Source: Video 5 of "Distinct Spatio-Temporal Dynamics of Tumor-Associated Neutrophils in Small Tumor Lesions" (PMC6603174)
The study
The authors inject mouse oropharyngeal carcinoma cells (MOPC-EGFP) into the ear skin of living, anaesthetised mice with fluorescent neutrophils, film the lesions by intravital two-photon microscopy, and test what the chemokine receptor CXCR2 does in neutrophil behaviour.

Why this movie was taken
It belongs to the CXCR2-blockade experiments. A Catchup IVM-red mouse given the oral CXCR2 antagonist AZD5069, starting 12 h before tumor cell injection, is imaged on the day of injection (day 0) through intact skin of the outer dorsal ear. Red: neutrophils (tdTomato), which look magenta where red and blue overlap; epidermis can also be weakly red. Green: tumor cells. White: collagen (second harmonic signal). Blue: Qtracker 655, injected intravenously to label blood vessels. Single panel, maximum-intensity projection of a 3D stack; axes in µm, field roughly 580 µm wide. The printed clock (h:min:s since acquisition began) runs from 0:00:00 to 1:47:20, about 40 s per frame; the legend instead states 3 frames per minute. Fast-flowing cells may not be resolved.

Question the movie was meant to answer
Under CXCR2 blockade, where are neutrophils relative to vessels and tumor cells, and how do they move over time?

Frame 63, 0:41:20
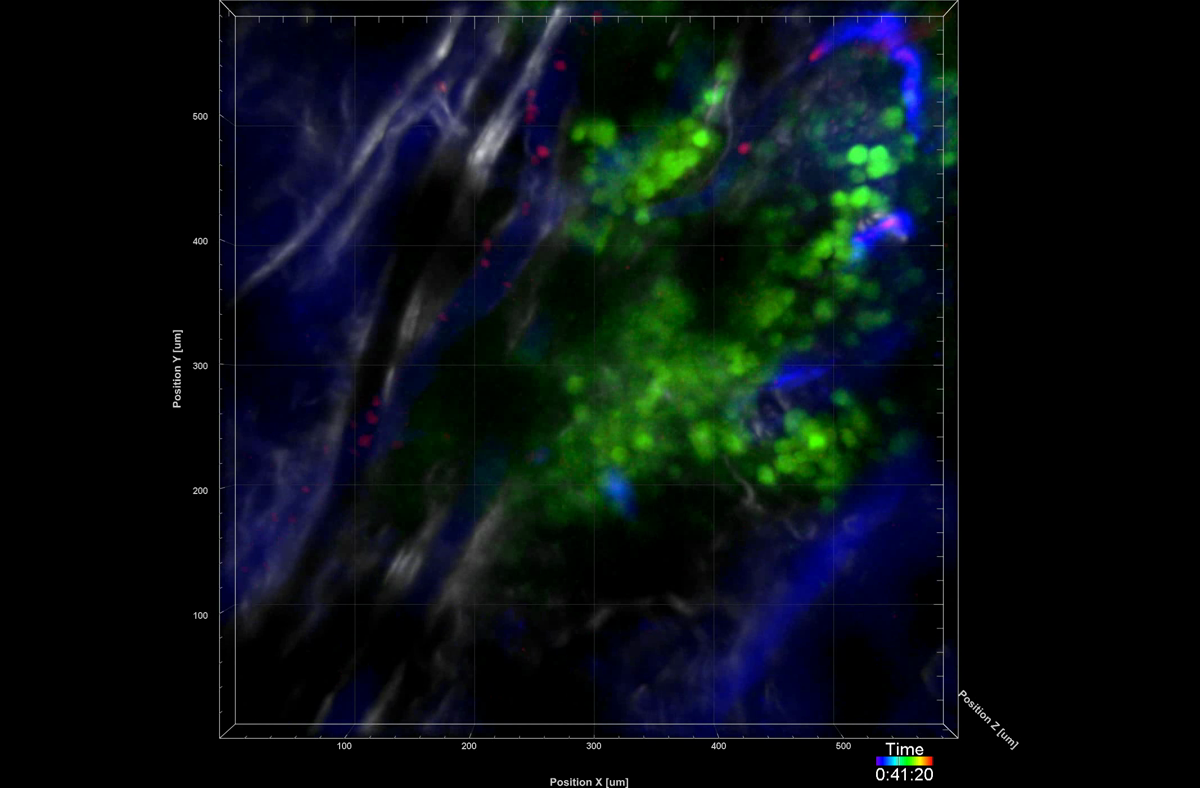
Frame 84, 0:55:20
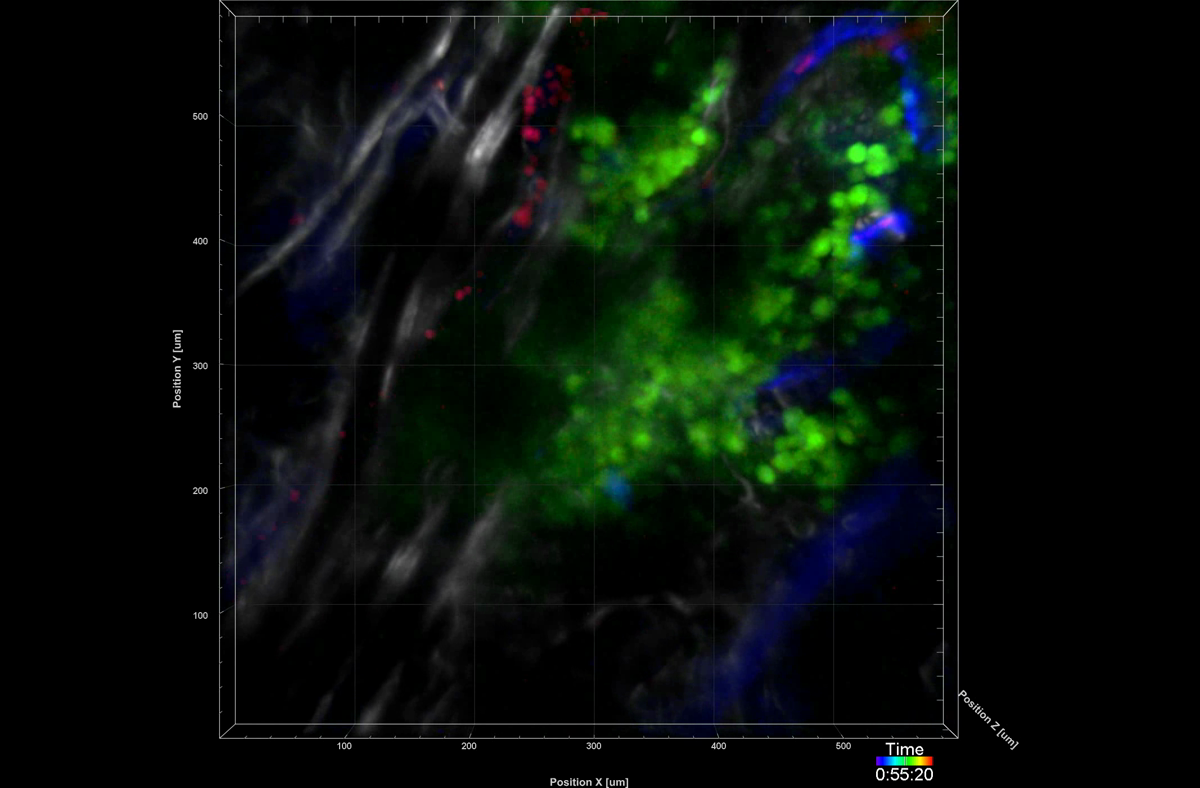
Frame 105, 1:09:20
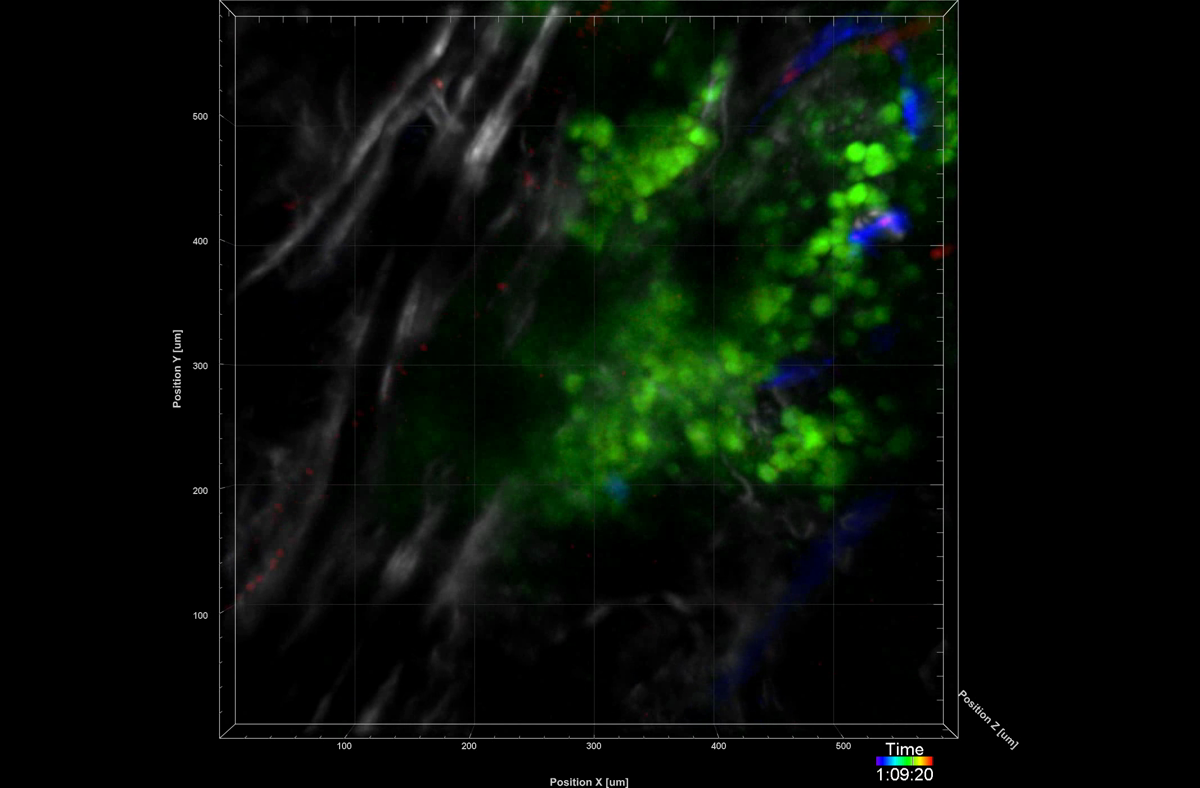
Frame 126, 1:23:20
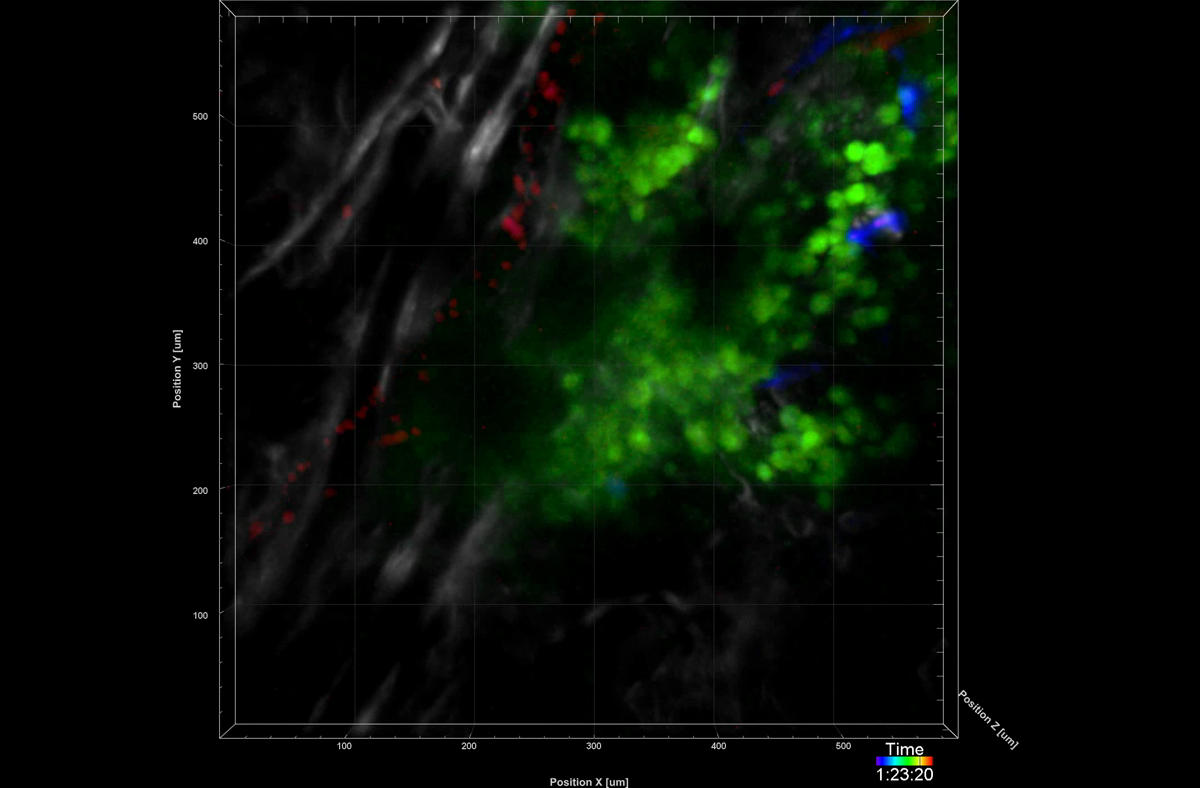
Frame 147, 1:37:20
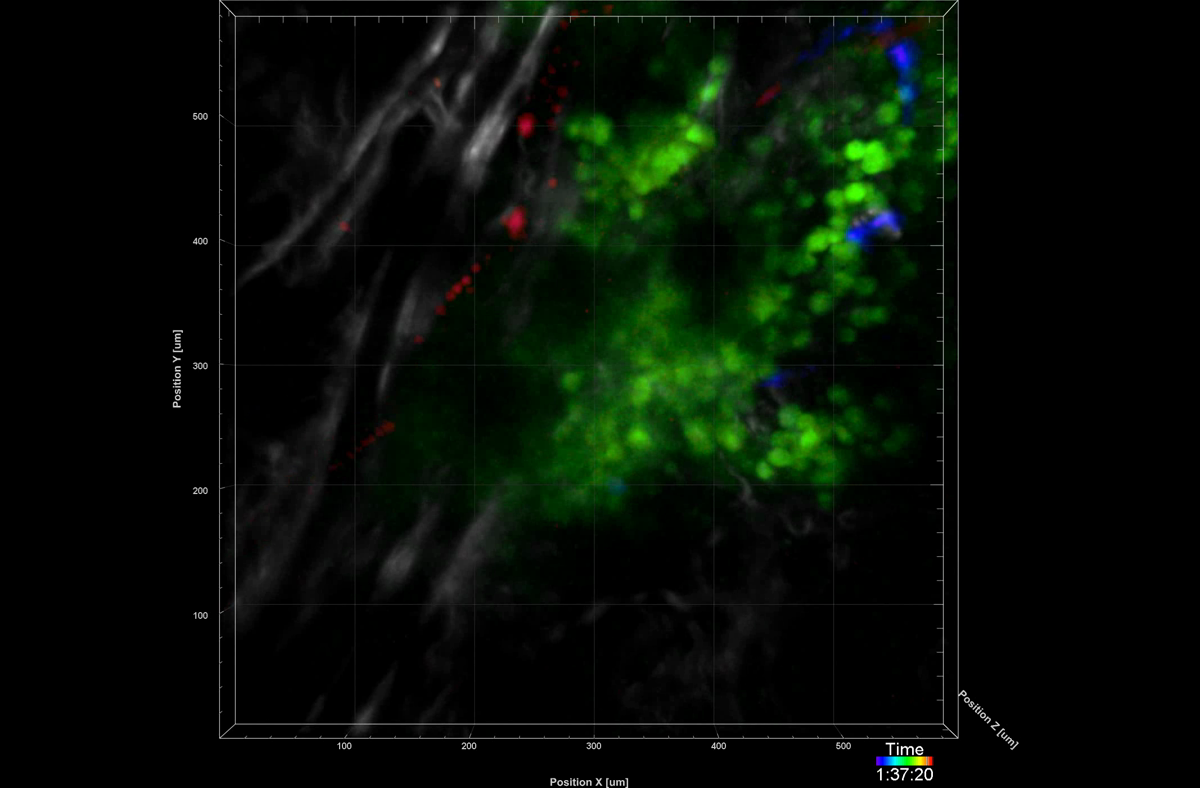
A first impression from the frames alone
Neutrophil traffic comes in irregular bursts separated by near-empty lulls. Seen: dense strings or packed stretches (0:54:40-0:55:20, 1:02:40, 1:13:20, 1:19:20, 1:47:20) alternate with almost empty venule (1:00:00, 1:09:20, 1:16:00-1:16:40). Between 0:54:40 and 0:55:20 the load shifts from most of the vessel to one end in a single 40 s step. Tumor and collagen stay steady across these swings, so focus is a poor explanation. Known: rolling flux depends on wall shear, endothelial activation and blood neutrophil count. Inference: a steady supply of independent cells should fluctuate less. Upstream vasomotion, jams that form and release, or pulsed supply could bunch the cells. Later peaks also look larger than early ones, so CXCR2-independent wall interaction may be rising.

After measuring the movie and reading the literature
Rolling neutrophil traffic fluctuates irregularly along one venule
The number of white blood cells seen rolling along one skin vessel beside injected tumor cells changes severalfold from scan to scan, but random arrivals with each moving cell recorded several times per scan could produce much of this, so no special pulsing mechanism is shown.

The test that would settle this, counting each cell once in raw z-slices or at high speed, cannot be run on these projections. A surge-by-surge test also went against a simple travelling-burst account. The cause therefore stays open.

In this CXCR2-blocked mouse, neutrophils are visible along a venule beside the tumor cells. The first reader saw irregular bursts and lulls. The swings are real, in one venule over 119 frames. Spots range from 9 to 55 per frame, with variance 2.9 times the mean, above 1 at all four count thresholds, and red area changes about 14-fold. Tumor and collagen steps of about 1% or less make focus a poor explanation, although late in the movie area and tumor signal correlate at 0.34. Two parts of the claim are too strong: the named lulls still hold 11-21 dim spots, and traffic does not keep rising, since the last quarter falls back.

Do groups travel? Over the whole movie, upstream load predicts downstream load one frame later (0.46, against 0.16 in reverse; permutation p about 0.001 in six segments). This is confined to frames 104-162 (0.62); frames 44-103 show nothing (0.10). Of 17 upstream surges, 10 were followed by an above-median downstream frame, and 13 were preceded by one. Travel is thus seen in part of the movie only. Inlet counts carry no frame-to-frame memory and no significant period, which argues against rhythmic supply.

The excess over Poisson needs care. While a stack sweeps through depth, one rolling cell may be recorded several times. Simulated independent cells give a variance/mean of 0.7 if seen once, 1.2-1.8 if seen two or three times, and 2.2-2.4 if seen four times, near the observed 2.5-2.9. Neighbouring spots share a lane and are slightly too evenly spaced, which fits repeats and real trains equally. The true number of images per cell is unknown, and the peak of 55 exceeds the mean simulated maximum of about 41. Real clustering remains possible and undemonstrated.

Video 4 (AZD5069, day 6) shows similar area swings, but count variance of only 1.31 and no significant direction. Video 2, where vessel cells are slow or adherent, is steady. No vehicle-treated rolling vessel was found, so no drug effect can be claimed.

The paper reports rolling and adhesion; all three figures and the supplement were opened and none plots vessel traffic over time. The nearest opened outside paper, PMC4438521, measures mean rolling flux after CXCR2 loss in brain venules. What is left is a measured fluctuation of modest interest.

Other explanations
1. Real trains or clusters (secondary capture, hydrodynamic grouping, upstream jams), about 30%. For: neighbour excess out to about 70 µm (pair correlation 1.13-1.17); peaks at 95 and 111 above the mean simulated maximum; local clumps, e.g. frame 109; strong second-half coupling (0.62). Against: no memory at the inlet; repeat images give the same signatures; only 10 of 17 surges are followed downstream.
2. Pulsed supply or vasomotion, about 12%. For: slow hump across quarters. Against: no significant period; the upper-right vessel correlates weakly at every lag (0.16-0.23), left capillaries -0.06 and right-edge cells -0.21 at lag 0. Diameter and flow not measurable here.
3. Focus, drift, bleaching, display: about 5%. Against: tumor and collagen steady; for: r +0.34 with tumor late in the movie.
4. Rising CXCR2-independent wall interaction: below 5%. Last quarter falls back to 21.7. Stationary cells go from 0.18 to 0.78 per frame, too few to matter.

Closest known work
PMC6603174 (source, opened): same movie; reports rolling and adhesion. Left as new: the measured fluctuation only.
PMC4438521 (opened), nearest opened outside paper: intravital rolling flux and adhesion in brain venules after LPS, with CXCR2 knockout or the antagonist SB225002. Same: CXCR2 loss or blockade and rolling. Differs: brain, mean flux, no fluctuation over time in the passages read; there rolling nearly disappears in knockouts, here rolling is visible under AZD5069.
PMC8230032 (opened at keywords): tether review; its reference list cites Kunkel 1998 on primary and secondary capture, not itself read.
PMC7700516 and PMC6008471: search openings only; ear venule rolling in diabetes, and venule-like devices; no burst analysis seen.
No direct match in searches, which cover older microcirculation work poorly.

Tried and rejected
Mask script ran out of memory, redone. Periodicity: autocorrelation bump near lag 8-9 did not survive an AR(1) test. Rising trend not supported. Field-wide pulsing: no consistent co-variation. Stationary cells removed: excess stays (3.05). Poisson with one image per cell rejected. Claim that groups travel throughout was dropped: absent in frames 44-103, 10 of 17 surges followed against 13 of 17 preceded, and not significant in Video 4. A runs test gave fewer alternations than shuffled data (48 vs 60.4 ± 5.5), in line with one-frame memory.

